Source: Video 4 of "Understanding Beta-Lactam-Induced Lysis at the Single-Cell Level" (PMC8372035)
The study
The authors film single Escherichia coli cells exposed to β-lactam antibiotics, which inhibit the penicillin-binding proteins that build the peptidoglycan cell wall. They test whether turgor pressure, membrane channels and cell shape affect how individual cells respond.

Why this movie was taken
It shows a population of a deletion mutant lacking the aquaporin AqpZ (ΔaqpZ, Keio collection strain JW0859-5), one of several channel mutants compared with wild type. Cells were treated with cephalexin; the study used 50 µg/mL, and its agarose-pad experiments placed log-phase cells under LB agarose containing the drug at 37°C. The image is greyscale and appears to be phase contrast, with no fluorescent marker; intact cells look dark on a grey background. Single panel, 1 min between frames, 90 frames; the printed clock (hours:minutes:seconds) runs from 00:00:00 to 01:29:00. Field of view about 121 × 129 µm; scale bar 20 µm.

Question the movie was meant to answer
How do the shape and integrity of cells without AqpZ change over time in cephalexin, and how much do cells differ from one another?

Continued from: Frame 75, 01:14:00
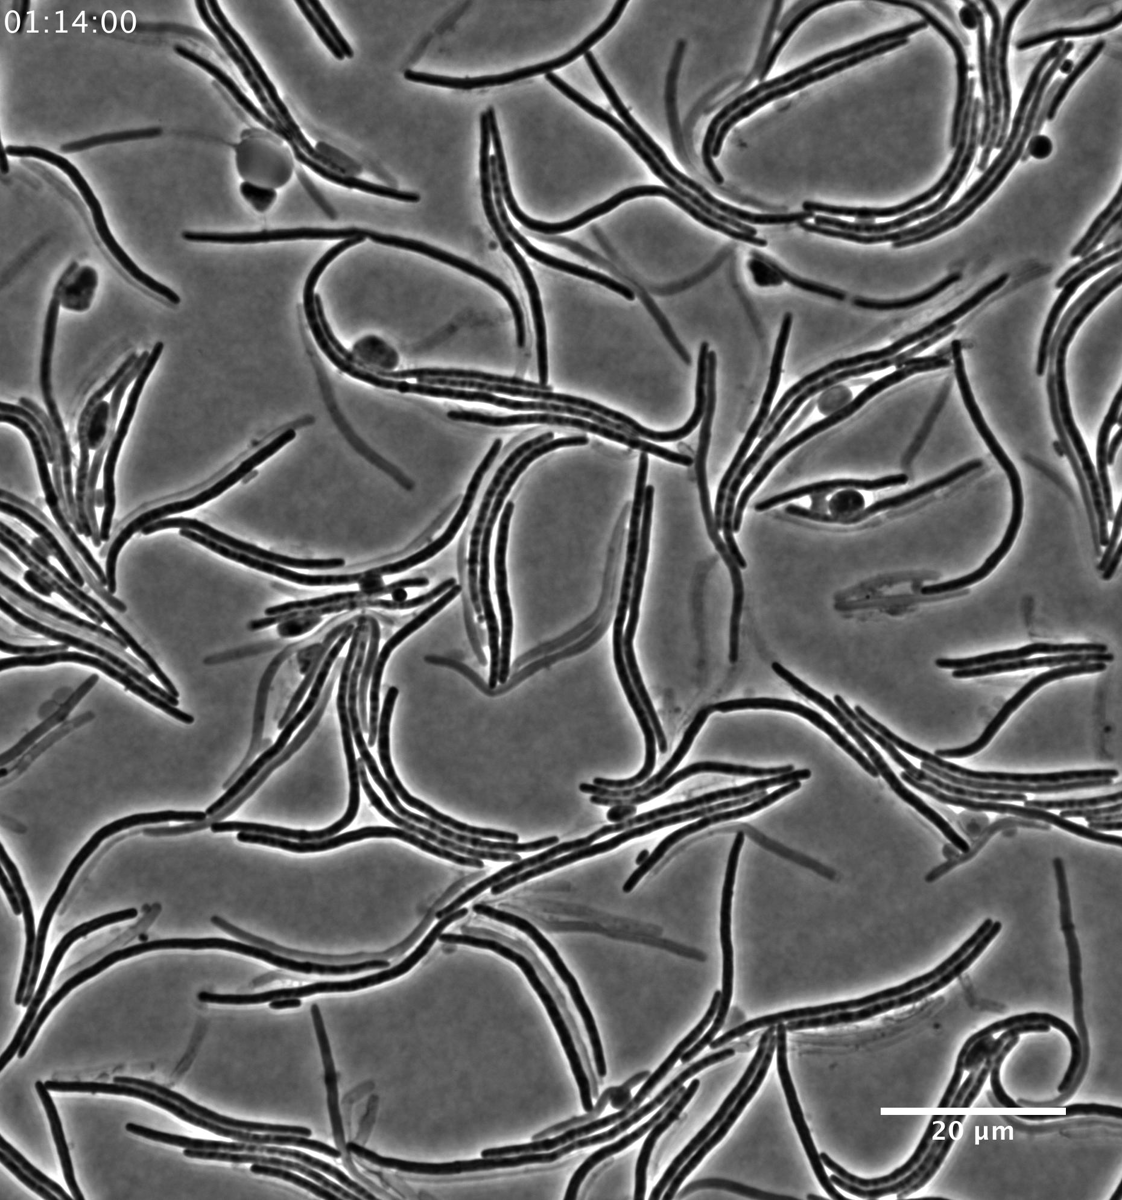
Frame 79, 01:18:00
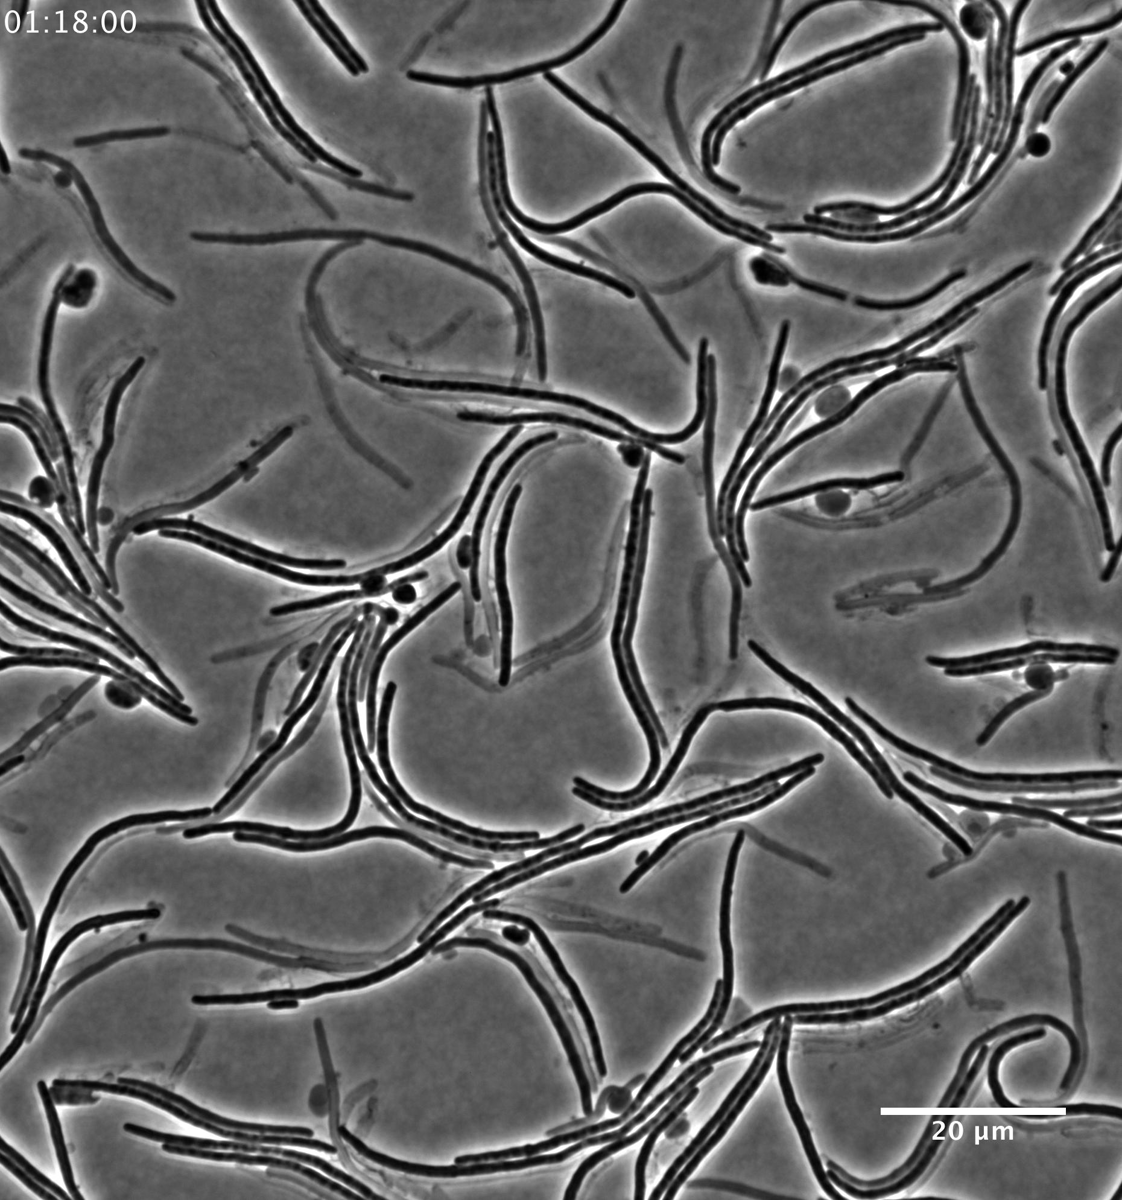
Wall failure keeps spreading, and several bodies show that loss of cytoplasm can precede collapse of the bulge. On the curved filament in the upper left, the body stays dense through 76 min, pales together with its rod at 77 and is gone by 78. The two probably share cytoplasm, and a leak drained them before the membrane outline disappeared.

The large pale body near the top left vanishes by 77 min, while its dense cap survives as a compact, teardrop-shaped body pointing toward the roughly 40 µm filament beneath, to which a thin strand joined it through 76 min. By 78 the cap is gone and that filament, fully dense at 77, has dimmed along its whole length. The cap was therefore probably this filament's own bulge: when it burst, one continuous cytoplasm drained through the narrow opening. A bulge several micrometres from its cell can thus be its rupture point.

In the bulged pair right of centre, one partner empties while the other stays dense, so these are probably separate cells. New bulges continue to form, while some intact filaments still lengthen slightly.

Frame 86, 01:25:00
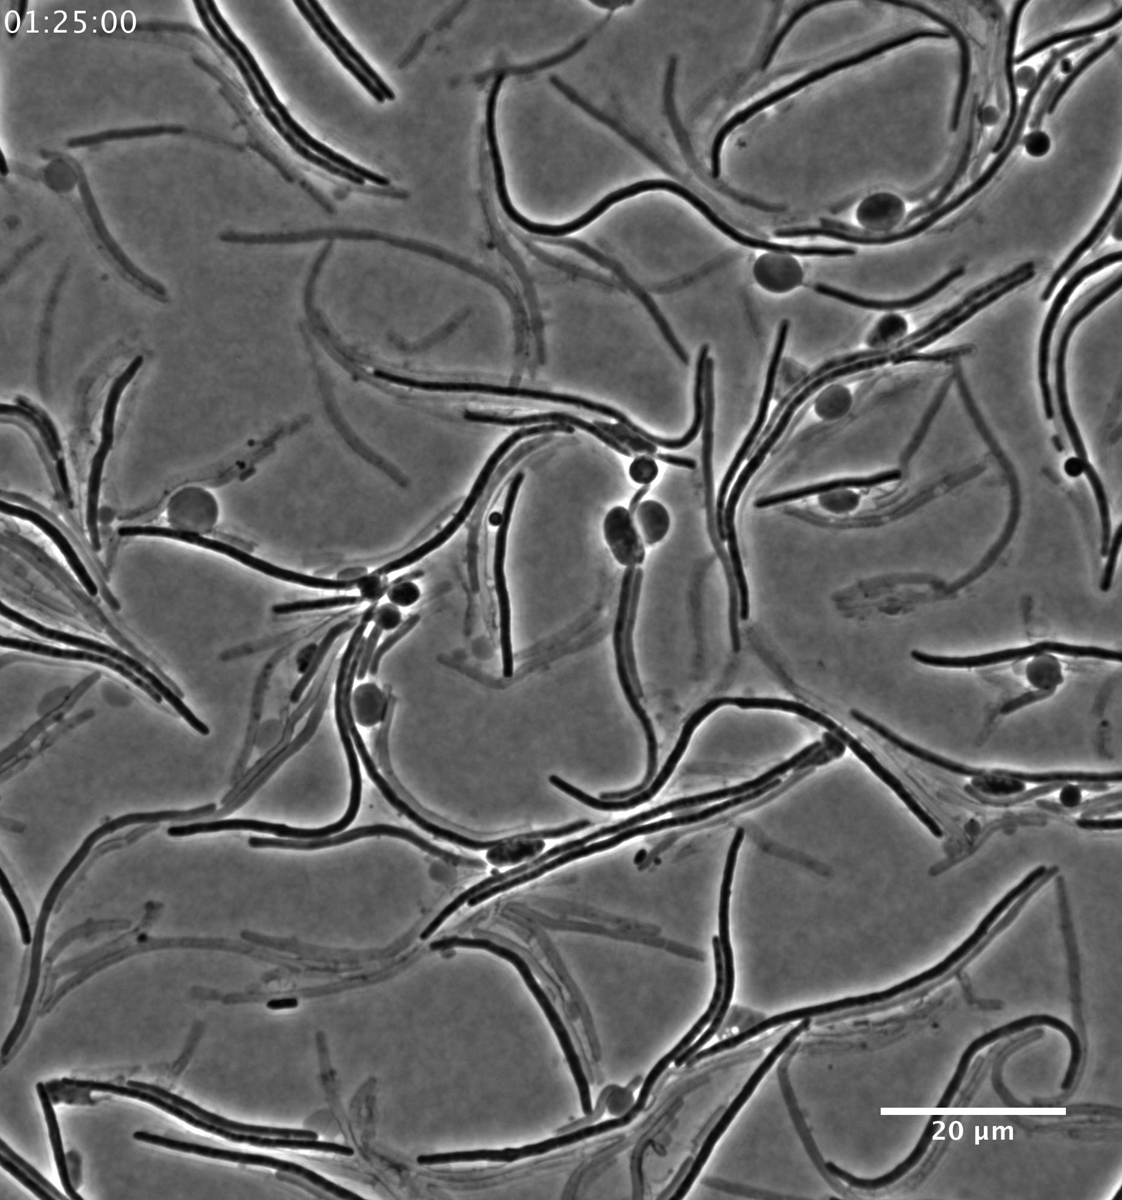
Wall failure is still removing filaments, and bulging cells lose density at very different rates. In the central side-by-side pair, a dense body emerges by 79 min and a second, small one shows by 80. Between 80 and 81 min the second balloons into a pale sphere about 4 µm across while its rod below turns grey, so cytoplasm probably rushed into the bulge as water entered. The first stays darker and granular, and its rod fades gradually from about 83 min. Both rods remain greyer than intact cells but darker than old ghosts at 85 min. Dilution probably explains this, with some leakage possible, before final rupture.

Elsewhere, a large pale body near the bottom edge is present at 82 min and gone by 85, while a filament right of centre pales between 84 and 85 with no bulge resolved.

In the lower left, a roughly 3 µm cell stays dense as the long filament touching it empties. It is probably one of the non-growing short cells, and its survival fits known growth-dependent β-lactam killing: little wall growth, little damage.

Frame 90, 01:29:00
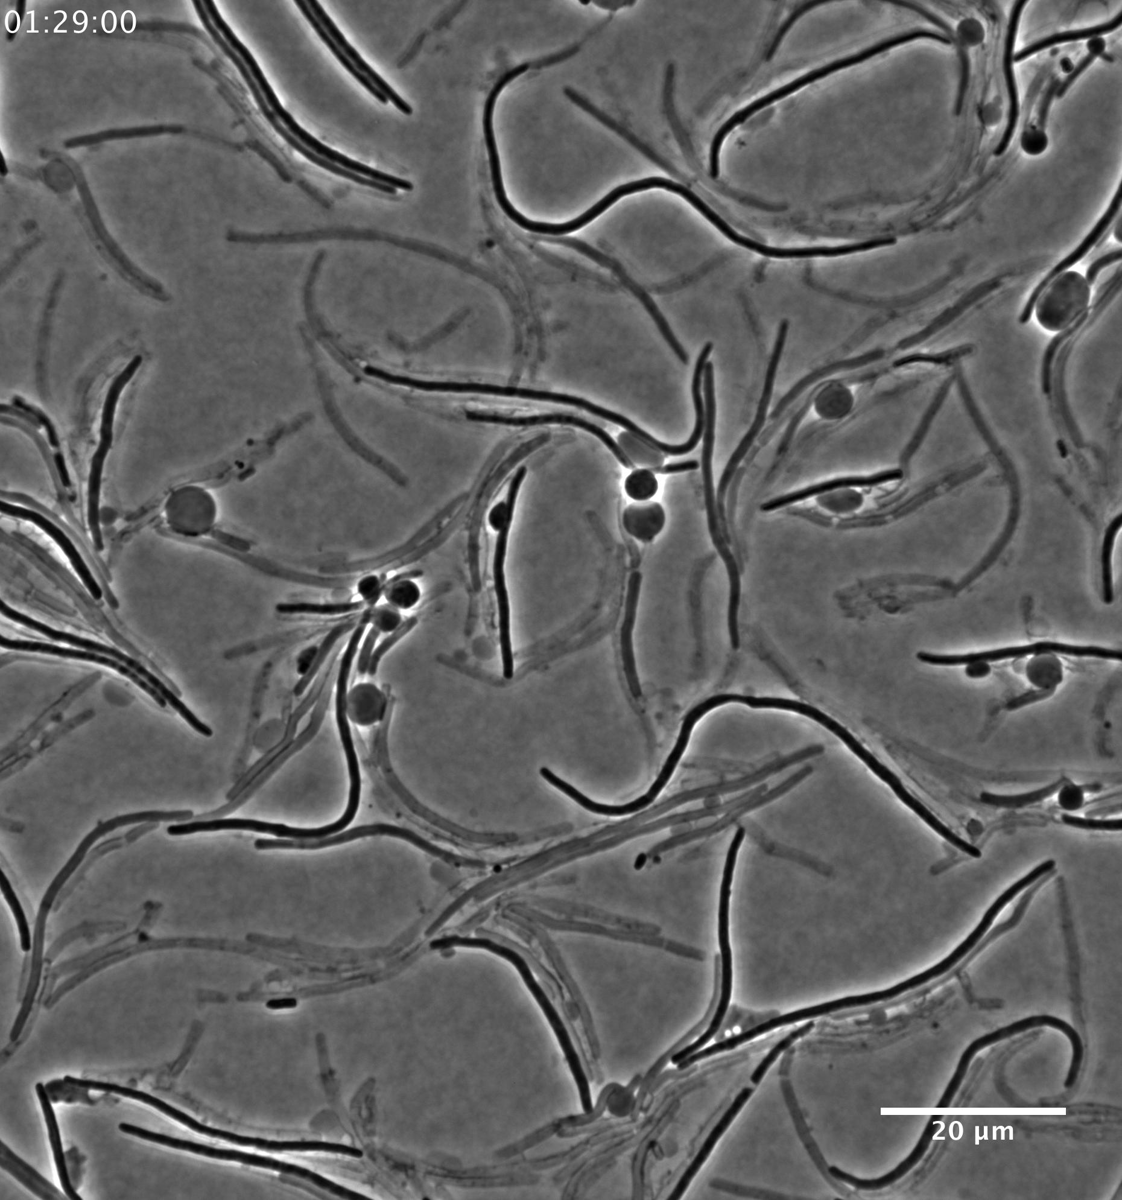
Wall failure is still outrunning growth at the end of the movie, and swelling continues until membranes give way. A dense body of about 2 µm at the right edge becomes a pale sphere of roughly 5 to 6 µm within a minute, lasts until 88 min and is gone by 89. In the upper-right stack, a dense body enlarges and pales by 87 min and vanishes by 88 as its filament empties. Water probably enters such bulges rapidly without AqpZ, while cytoplasm from the rod may add volume.

In the central bulging pair, the darker, granular body collapses first, by 88 min, while the paler sphere persists, so dilution alone does not predict rupture. The long parallel filaments below it empty together by 89.

One intact, winding filament still gains about 10% in four minutes, while the non-growing 3 µm cell stays dense. These mutants therefore share filamentation but differ greatly in survival time; AqpZ's contribution needs the wild-type comparison.

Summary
*E. coli* withstands turgor with a peptidoglycan wall. Cephalexin is known to inhibit mainly the septal transpeptidase PBP3, so sidewall growth can continue while division stalls. At 0 min the ΔaqpZ cells were dense rods of roughly 3 to 6 µm, many constricted. Three constricted pairs emptied early: one within a minute at 6 min, one over 5 to 9 min, with pale material appearing beside its waist, and one from 13 min. The rest filamented without clear widening, lengthening by a quarter to a third in the first 12 min and then doubling roughly every 25 to 30 min through 43 min.

Lysis resumed at 43 min, and bulges appeared from about 47 min. Hydrolase cutting at blocked division sites probably opened gaps through which turgor pushed the membrane. Some bulges burst within a minute, while others lasted many minutes, swelling or paling first; one small dense body persisted for over 30 min. Many other filaments emptied with no bulge resolved at one-minute sampling. From about 57 min wall failure accelerated. The area of dense cells peaked near 67 min, then fell by more than half, leaving by 89 min many ghosts that still kept their filament shape, scattered bulges, and a minority of intact dense filaments, at least one still elongating.

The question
The movie answers the descriptive question clearly for this mutant. Cells without AqpZ go from rods (0 min) to narrow filaments (34 min), then to bulged cells and ghosts (57 and 74 min), with dense survivors beside ghosts at 89 min. Cells differ greatly: lysis times span about 6 min to beyond the end, bulge lifetimes range from about a minute to more than 30 min, and some cells barely grow.

It answers only partly how much they differ, because crowding, cells leaving the field and one-minute sampling prevent a full count. It does not show what AqpZ contributes, since no wild type is included. The study's separate wild-type movie (MG1655) also shows filaments, bulges and ghosts, but its different strain background and denser field make it a poor matched control. This movie shows only that bulging, rapid swelling and lysis can happen without AqpZ.

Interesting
Deaths came in two waves, first a few constricted pairs, then filaments from 43 min. Cells caught mid-septation may be especially fragile. I am moderately sure of the pattern but not the cause, given three early cases. Labelled FtsZ or FtsN with timed drug addition could test it.

A non-growing cell of about 3 µm stayed dense to 89 min while touching filaments emptied. It may be a tolerant dormant cell, or already dead but intact. I am confident it did not grow, unsure it was alive. Drug washout, regrowth and a membrane-integrity dye would distinguish these.

Bulge paling and collapse are separable: in one pair the darker body collapsed before the paler sphere, and some spheres reached about 6 to 7 µm. One dense bulge hung from a 40 µm filament by a thin strand, and the whole filament dimmed in the minute the bulge vanished, so a single opening probably drained it. Water influx probably dilutes contents, while rupture depends on the membrane or residual outer layers; pad flattening makes volumes uncertain. I am fairly sure of the sequence, not the mechanism. Cytoplasmic GFP, inner- and outer-membrane markers and osmotic shifts, compared with wild type, would test it.

